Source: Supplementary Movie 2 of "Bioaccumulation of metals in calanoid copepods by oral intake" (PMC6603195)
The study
The authors work with two calanoid copepods, Eurytemora affinis (temperate) and Pseudodiaptomus annandalei (tropical). They use a dye test to ask how surrounding water interacts with the animals, and separately compare metals supplied in water with metals supplied in algal food.

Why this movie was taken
It is the dye test for Eurytemora affinis. A live female, without eggs and unfed for more than 24 hours, is filmed by light microscopy before dye, with blue food dye in the water, and after rinsing and transfer to clear water. Dye exposure was about five minutes. The blue colour is the food dye; there is no fluorescent marker. The volume of water was reduced to keep the animal in view. The movie is an edited series of clips with printed captions giving the stage; magnification changes between clips. The last clip is labelled 4 hours 30 minutes in clear water and has a 100 µm scale bar. The frame interval is not stated.

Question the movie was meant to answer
Does dye from the water enter the animal, and if so by what route, where is it seen, and does this change over time in clear water?

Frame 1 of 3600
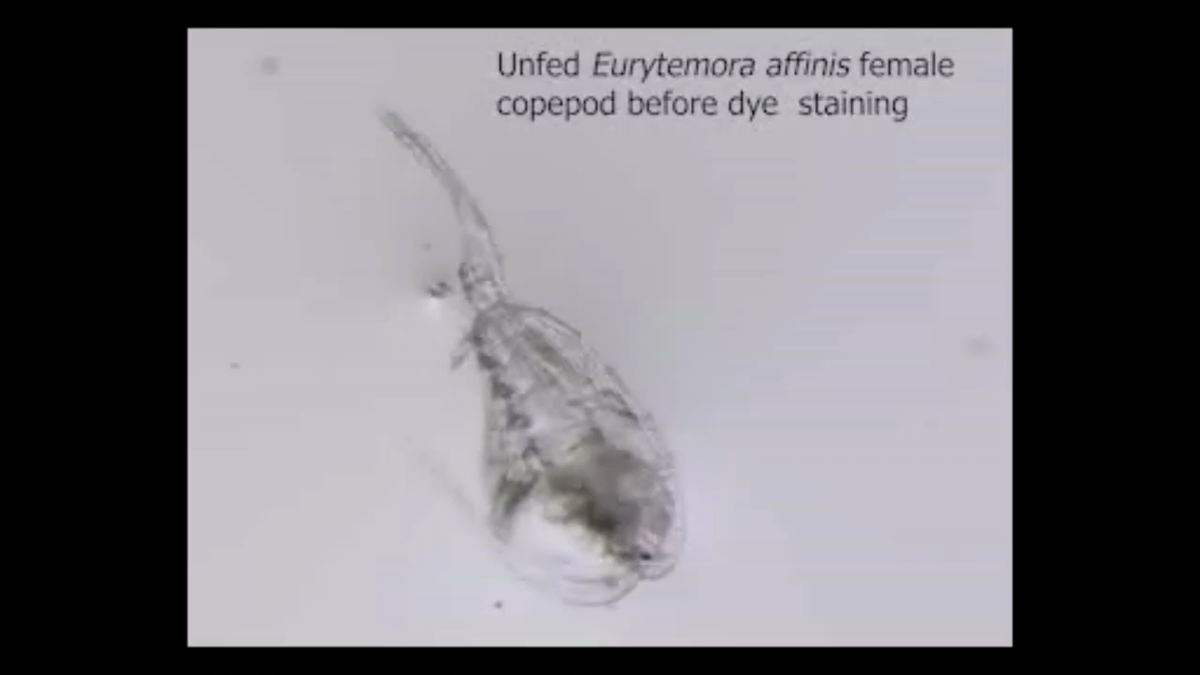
The animal is a live female calanoid copepod, a transparent crustacean whose gut runs from a ventral mouth near the head, through the broad prosome and narrow urosome, to an anus near the tail end. In copepods generally, the foregut and hindgut are cuticle-lined, while the midgut between them digests and absorbs, and muscle contractions move its contents. Calanoids have no gills. *Eurytemora affinis* tolerates wide salinity changes, and its known sites of ion exchange are the maxillary glands and the Crusalis organs inside the swimming legs (PMC4780390), so the legs as well as the gut deserve watching for dye.

The dye makes water traffic visible: it could be swallowed at the mouth, drawn in at the anus, cross thin cuticle, or merely stick to the surface. Withholding food for more than a day reduces the chance that dye enters attached to food.

Here she is undyed, and neither her tissues nor her limbs show dye colour. The small dark spot at the head end is probably the naupliar eye, and the swimming legs line the ventral side. The dark olive mass in the anterior prosome is probably mostly the folded, bristly mouthparts, with the midgut hard to see beside them; a fainter strand continues toward the urosome. This natural pigmentation is the baseline against which later colour must be judged. One still cannot show gut movement.

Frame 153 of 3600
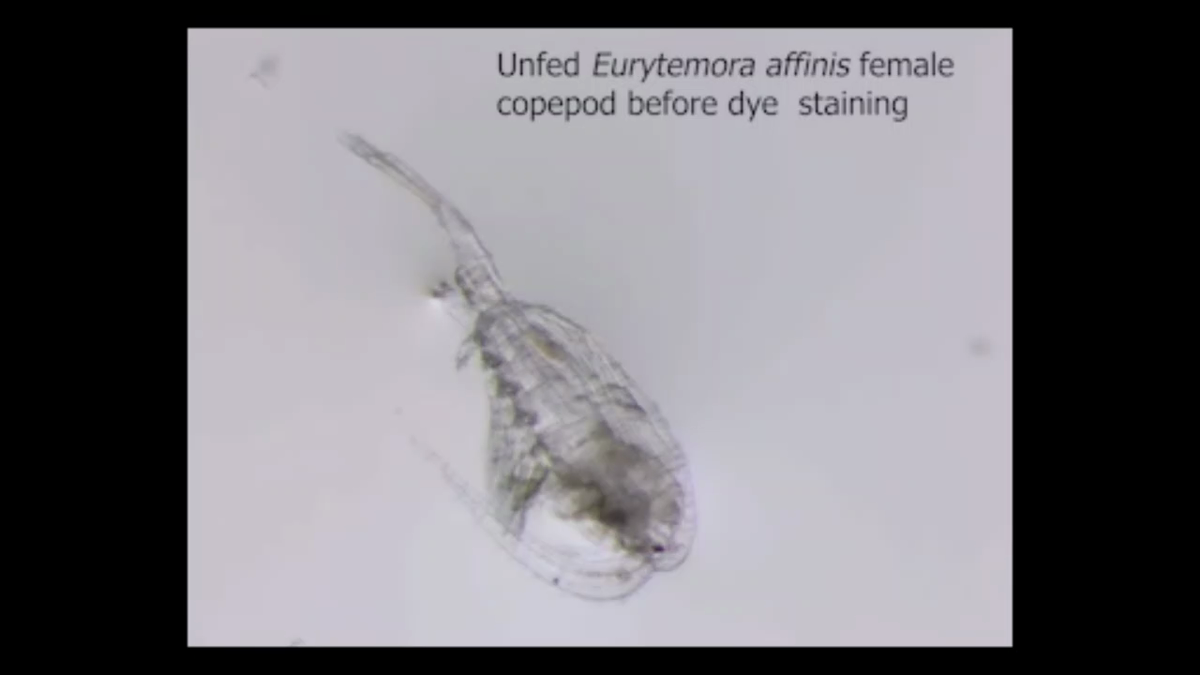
The unfed female is alive and actively moving her limbs, although she stays almost in place, probably because little water is left around her. Her swimming legs, at rest folded forward under the prosome, swing away from the body as a fan, blur as they sweep toward the tail, and are folded forward again by the end. In calanoids generally, paired legs are joined by a coupler and driven by trunk muscles, and this backward sweep is the power stroke of swimming or escape. A limb nearer the mouth, probably a maxilliped, also moves. The urosome bends ventrally, straightens and bends again.

These movements could stir water, later dyed, around the mouth and anus, but they do not show swallowing. The dark mass by the mouthparts keeps its outline, and the gut itself is too clear to judge peristalsis. A yellow-orange streak in the posterior prosome is now sharper, probably through focus; it may be carotenoid-tinted lipid or gut residue, and belongs to the undyed baseline.

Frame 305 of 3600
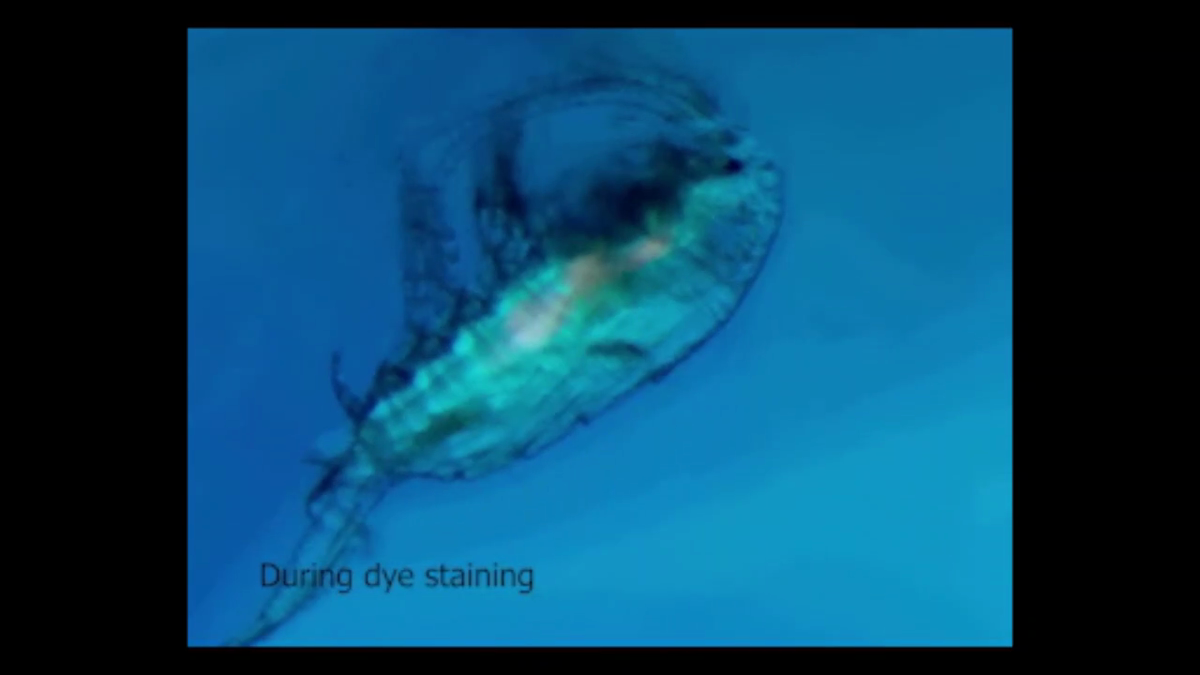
The female is now bathed in dye, and her tissues have not filled evenly with it: most of the prosome stays paler than the water, with nearly colourless patches along its ventral side. Her body probably displaces dyed water from the light path, most completely where it is thickest or pressed against the glass. Rapid, uniform passage across the body wall is therefore unlikely, though slight uptake could be hidden by the dye above and below her.

She turns her body early, then keeps nearly still while nearby dye streaks soften by mixing. In a later, closer clip she turns again, and her ventral limbs change posture, so she is alive and can bring dyed water past her mouthparts. The very dark area there may be dye held among the limbs, natural pigment or both. The dark posterior patch roughly matches the undyed baseline streak. No distinct dyed gut column or swallowing is visible, so the route remains open until rinsing.

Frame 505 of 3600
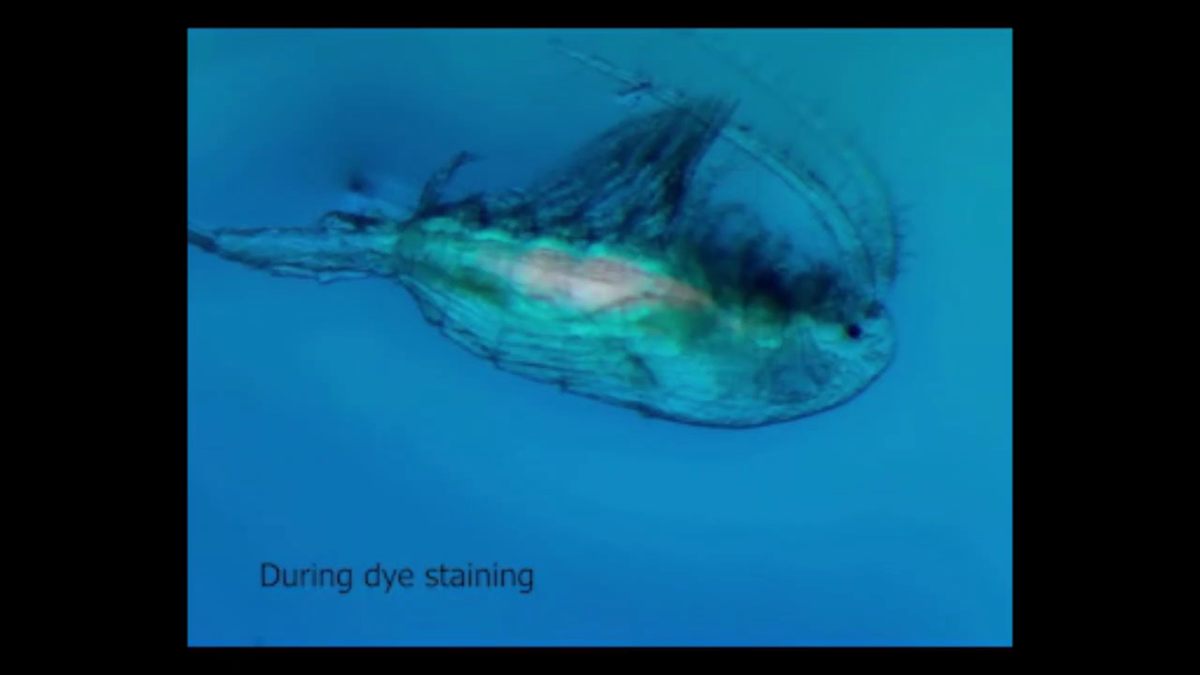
The female keeps her body interior distinct from the dyed water while moving only occasionally. Her urosome swings dorsally and partly back, and her rear swimming legs close forward against those in front, probably the recovery position between strokes. She then appears in a new orientation with all the legs folded into one fan; whether she turned herself or the clip was cut is unclear.

This view shows that much of the dark mass near the mouth is a fringe of setose mouthparts outside the body wall, so its darkness is not evidence of swallowed dye. These limbs shift slightly, but no sustained feeding beat is evident.

Inside the prosome, a pale pinkish band runs lengthwise, probably muscle or lipid-rich tissue lying where little dyed water crosses the light path. The greenish area beside it, probably midgut, and the olive posterior patch show no distinct dye column. Entry through the mouth, anus or cuticle therefore remains undecided.

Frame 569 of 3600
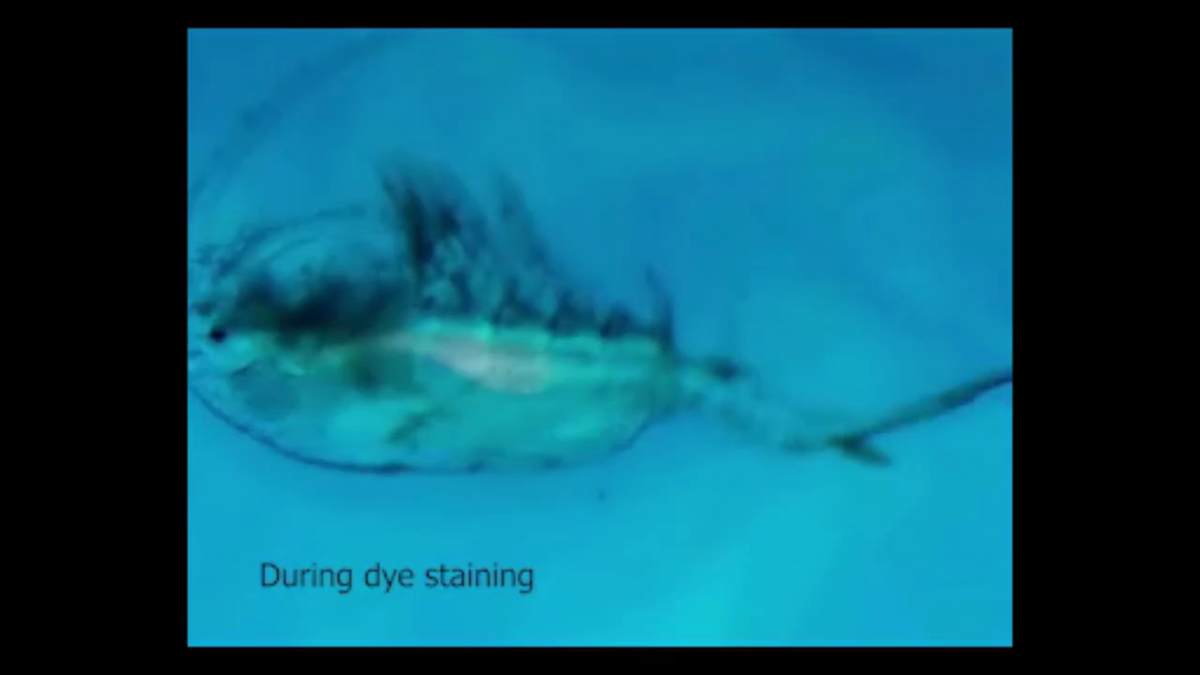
The female has relocated and reversed her heading, so she can still move through the dye, mixing it and bringing fresh dyed water past both mouth and anus. She first lies head-down, then stays almost still partly out of view, then swings round; a cut or stage shift may account for part of the relocation. Her swimming legs, earlier packed into one fan, are now partly separated along the ventral prosome, and her urosome bends dorsally. Trunk and limb muscles therefore probably still work normally after this exposure.

The pinkish band travels with her, shows fine striations and a thin orange strand beside it when sharp, then looks shorter and fainter as she turns. That favours muscle or another fixed tissue seen at changing angle and focus, rather than moving gut contents.

The dark patch near the caudal rami, close to the anus, could be overlapping cuticle and setae. With no continuous dye column inside the urosome or prosome, anal or oral uptake remains unproven.

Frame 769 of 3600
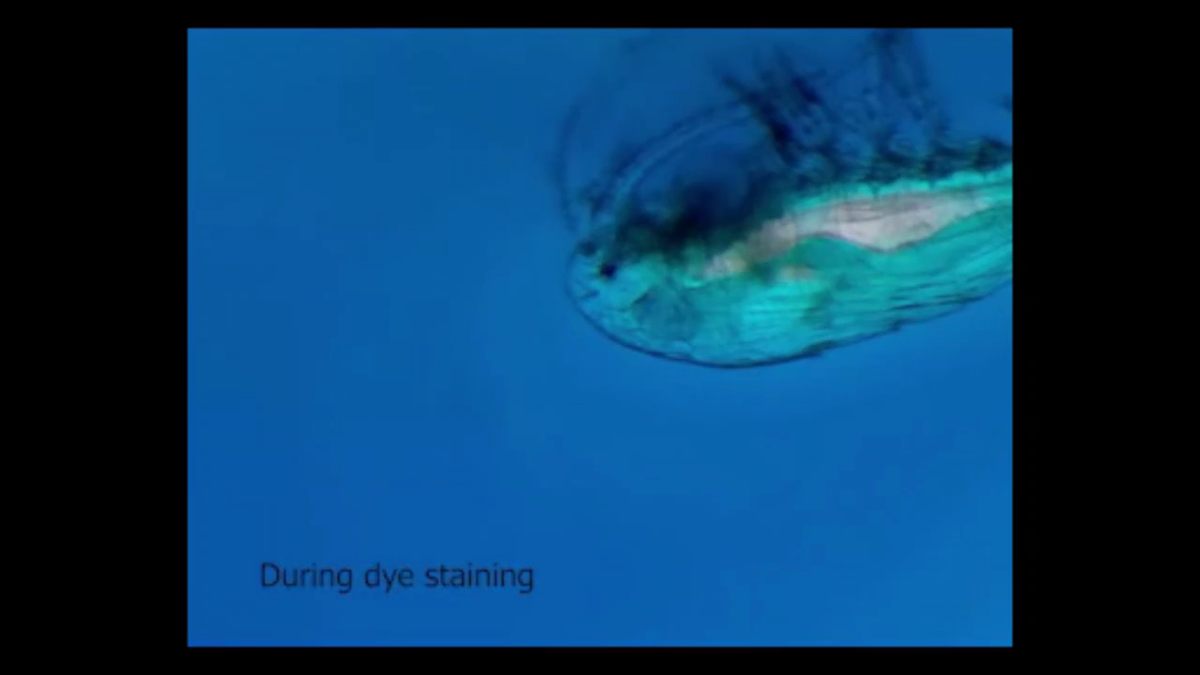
The female makes a quick relocation, then settles in water that holds more dye, or where the layer is deeper. Her urosome, bent dorsally at first, straightens in line with the prosome. She then leaves view, returns blurred, and comes to rest at a new angle, though stage movement or a cut may explain part of the shift. Her swimming legs end spread from the ventral prosome.

Her body does not darken to match the water. The prosome stays blue-green and paler than its surroundings, which again argues against rapid filling through the cuticle, although dye above and below her could mask slight entry.

The pinkish band now looks longer and sharper, narrowing toward the mouthparts, and fine lines run along both it and the dorsal prosome. This strengthens the case for longitudinal trunk muscle, although a lipid store is not excluded. Its larger appearance probably reflects her angle and focus. No blue column marks the gut, so neither swallowing nor anal uptake is shown.

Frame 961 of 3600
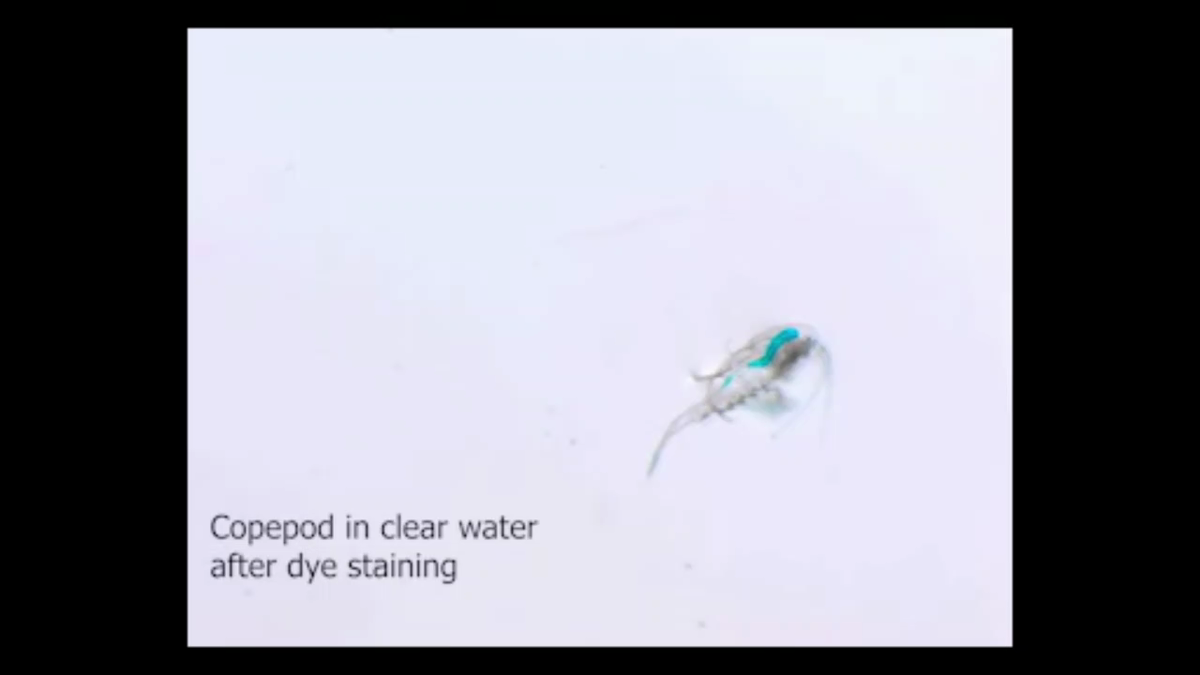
The rinsed female now shows that dye got inside her, and that inside the trunk it is confined to the gut. A dense dye column lies in the anterior prosome just dorsal to the mouthparts, tapers backward, and is followed by a gap and a small separate streak. The surrounding prosome is nearly colourless, so the earlier blue-green body tint came mostly from dyed water in the light path. That same water probably hid this column, so its apparent absence during staining was not evidence against uptake.

The sharp edges suggest dye in the midgut lumen, perhaps also bound to its lining. Having eaten nothing for a day, she probably swallowed dyed water; the anterior concentration favours the mouth, but anal entry is not excluded. Her swimming legs, antennae and caudal rami also carry a faint tint that the undyed legs lacked. It is probably dye held on cuticle and setae, but because the swimming legs of this species contain the ion-exchanging Crusalis organs (PMC4780390), a little uptake there cannot be ruled out.

She drifts and turns, and her swimming legs briefly swing out and return. The column turns with her, without clear peristalsis or emptying.

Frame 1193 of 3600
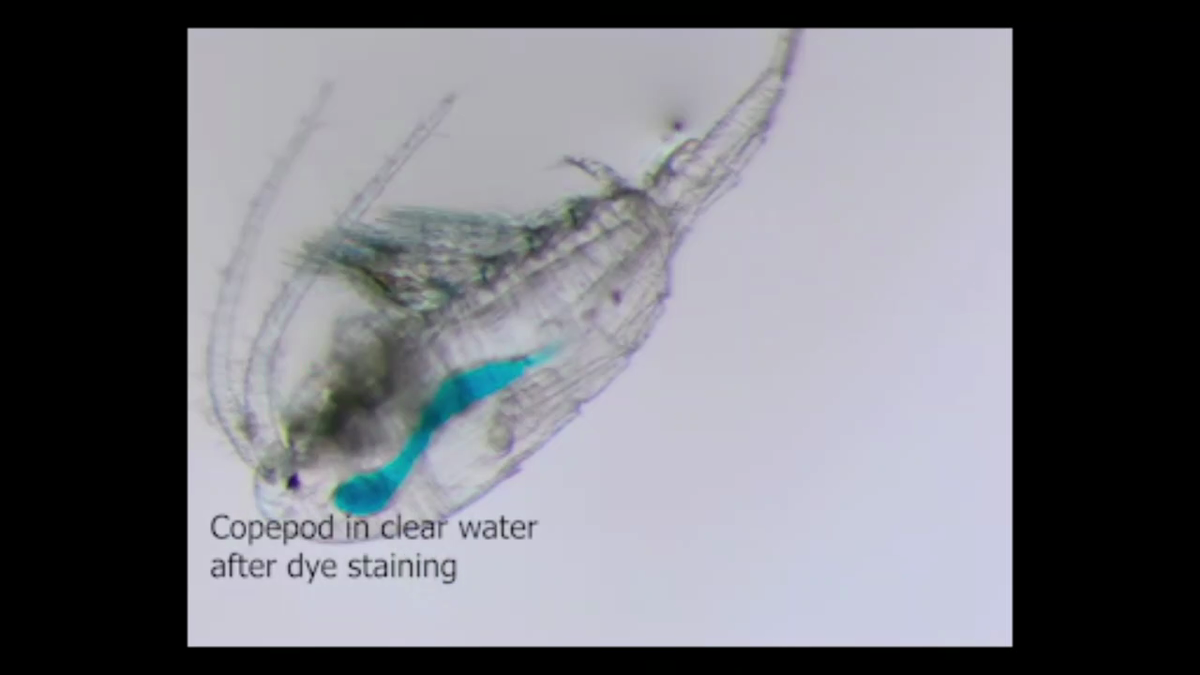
The female's midgut is contracting on its dyed contents. In a closer clip, while she holds nearly the same posture, the rear part of the front column narrows to about half its width and recovers at least four times, at irregular intervals, both before and after she turns. These are probably brief contractions of circular muscle around the lumen, the peristalsis that was not evident earlier. They bring no net transport yet: the column keeps its length, and the gap and separate rear slug remain throughout the clip.

The column's rounded front end reaches close behind the eye, probably filling the midgut's blind anterior pouch. The very last view follows a cut, and there a single column has a narrow waist and a finely tapered tail, with no rear slug. The slug may have merged with the column, been expelled or been hidden. A thread and a club-shaped body attached to her back, probably epibionts or debris, are also gone, so time has passed, and a different female cannot be fully excluded.

The clear space around the gut, probably haemocoel, and the fine fibres of probable trunk muscle show no obvious dye, so the midgut wall retains most of it. Her swimming legs open, and are folded after the cut. Mouth entry remains favoured, but not directly seen.

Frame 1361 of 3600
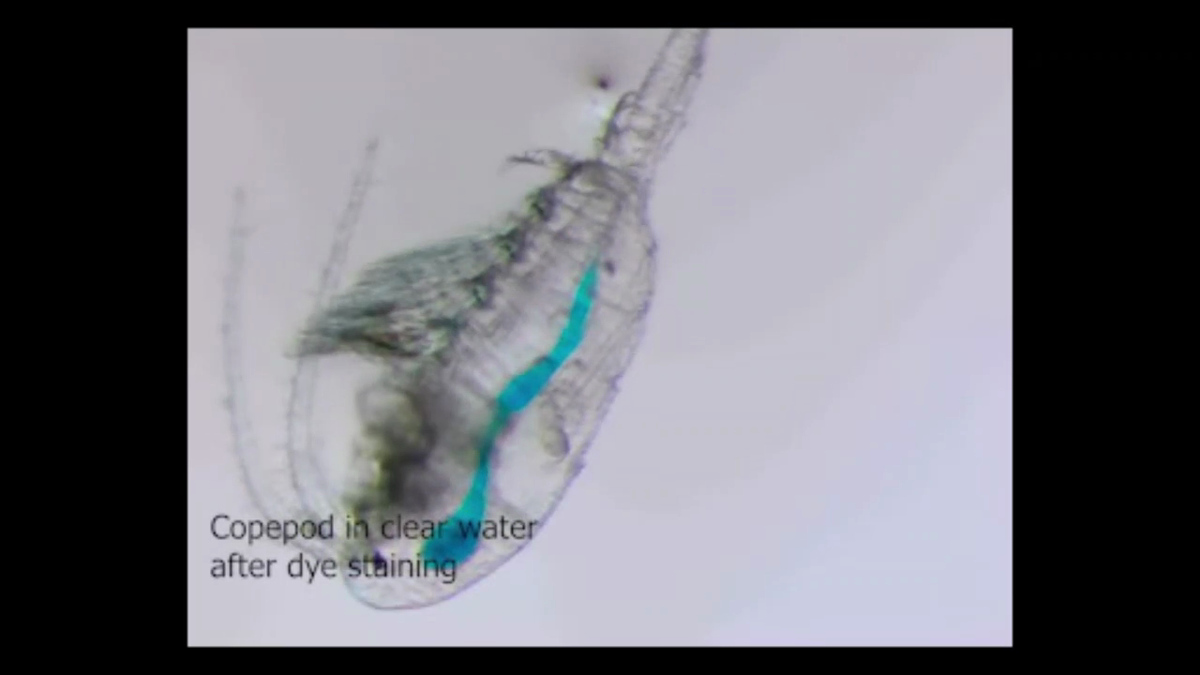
The midgut is now carrying part of its dyed contents tailward. While the female holds almost the same posture, the column's rear tip advances steadily toward the fixed dark speck in the posterior prosome and ends up beside it. At the same time, the waist behind the rounded front end tightens and shifts slightly rearward, and the swelling behind it draws out into a longer, thinner strand. Because most of this happens before she turns, viewing angle cannot explain it. It strengthens the case for peristalsis, with circular muscle around the midgut probably squeezing fluid ahead of a slow rearward constriction.

The front pouch stays full, so it is probably a reservoir that has not yet been emptied. This direction fits dye swallowed at the mouth, but gut muscle could also carry anally drawn water tailward again. No dye is evident in the visible urosome, and the clear space around the gut remains undyed, so neither expulsion nor leakage through the midgut wall is seen.

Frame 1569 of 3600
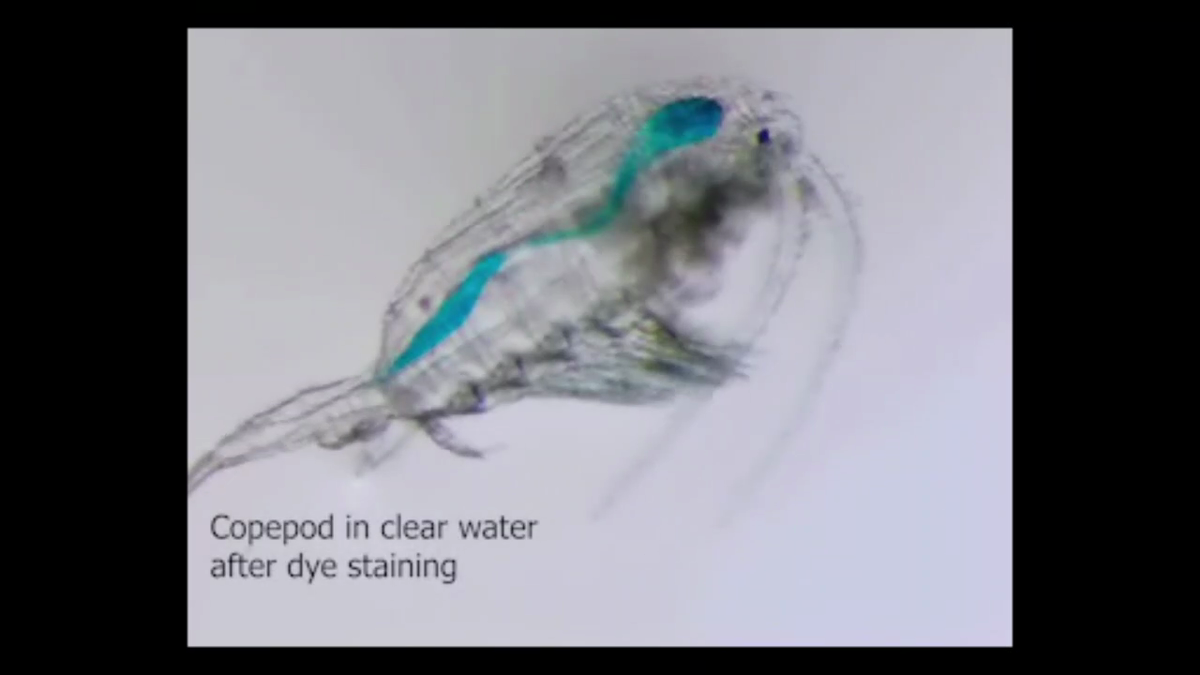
The midgut has driven the rear part of its dye the rest of the way through the prosome. The tip passes the dark speck while the female barely changes posture, then reaches the prosome-urosome junction about when she swings round, and stays there. Behind it, the constriction also moves rearward: the short waist near the mouthparts becomes a long, faint thread, leaving a spindle-shaped slug in the posterior prosome. A squeezed zone that follows the contents tailward is what peristalsis should produce, so that reading grows stronger; turning alters the apparent shape but cannot explain the earlier advance.

The front pouch stays full and dark, probably because its lumen is deep, so the gut is portioning its contents rather than emptying all at once. No dye is evident in the visible urosome, perhaps because the narrow gut beyond the junction is still closed. The anus is out of view, so expulsion cannot be judged. The tissue around the gut still shows no obvious dye.

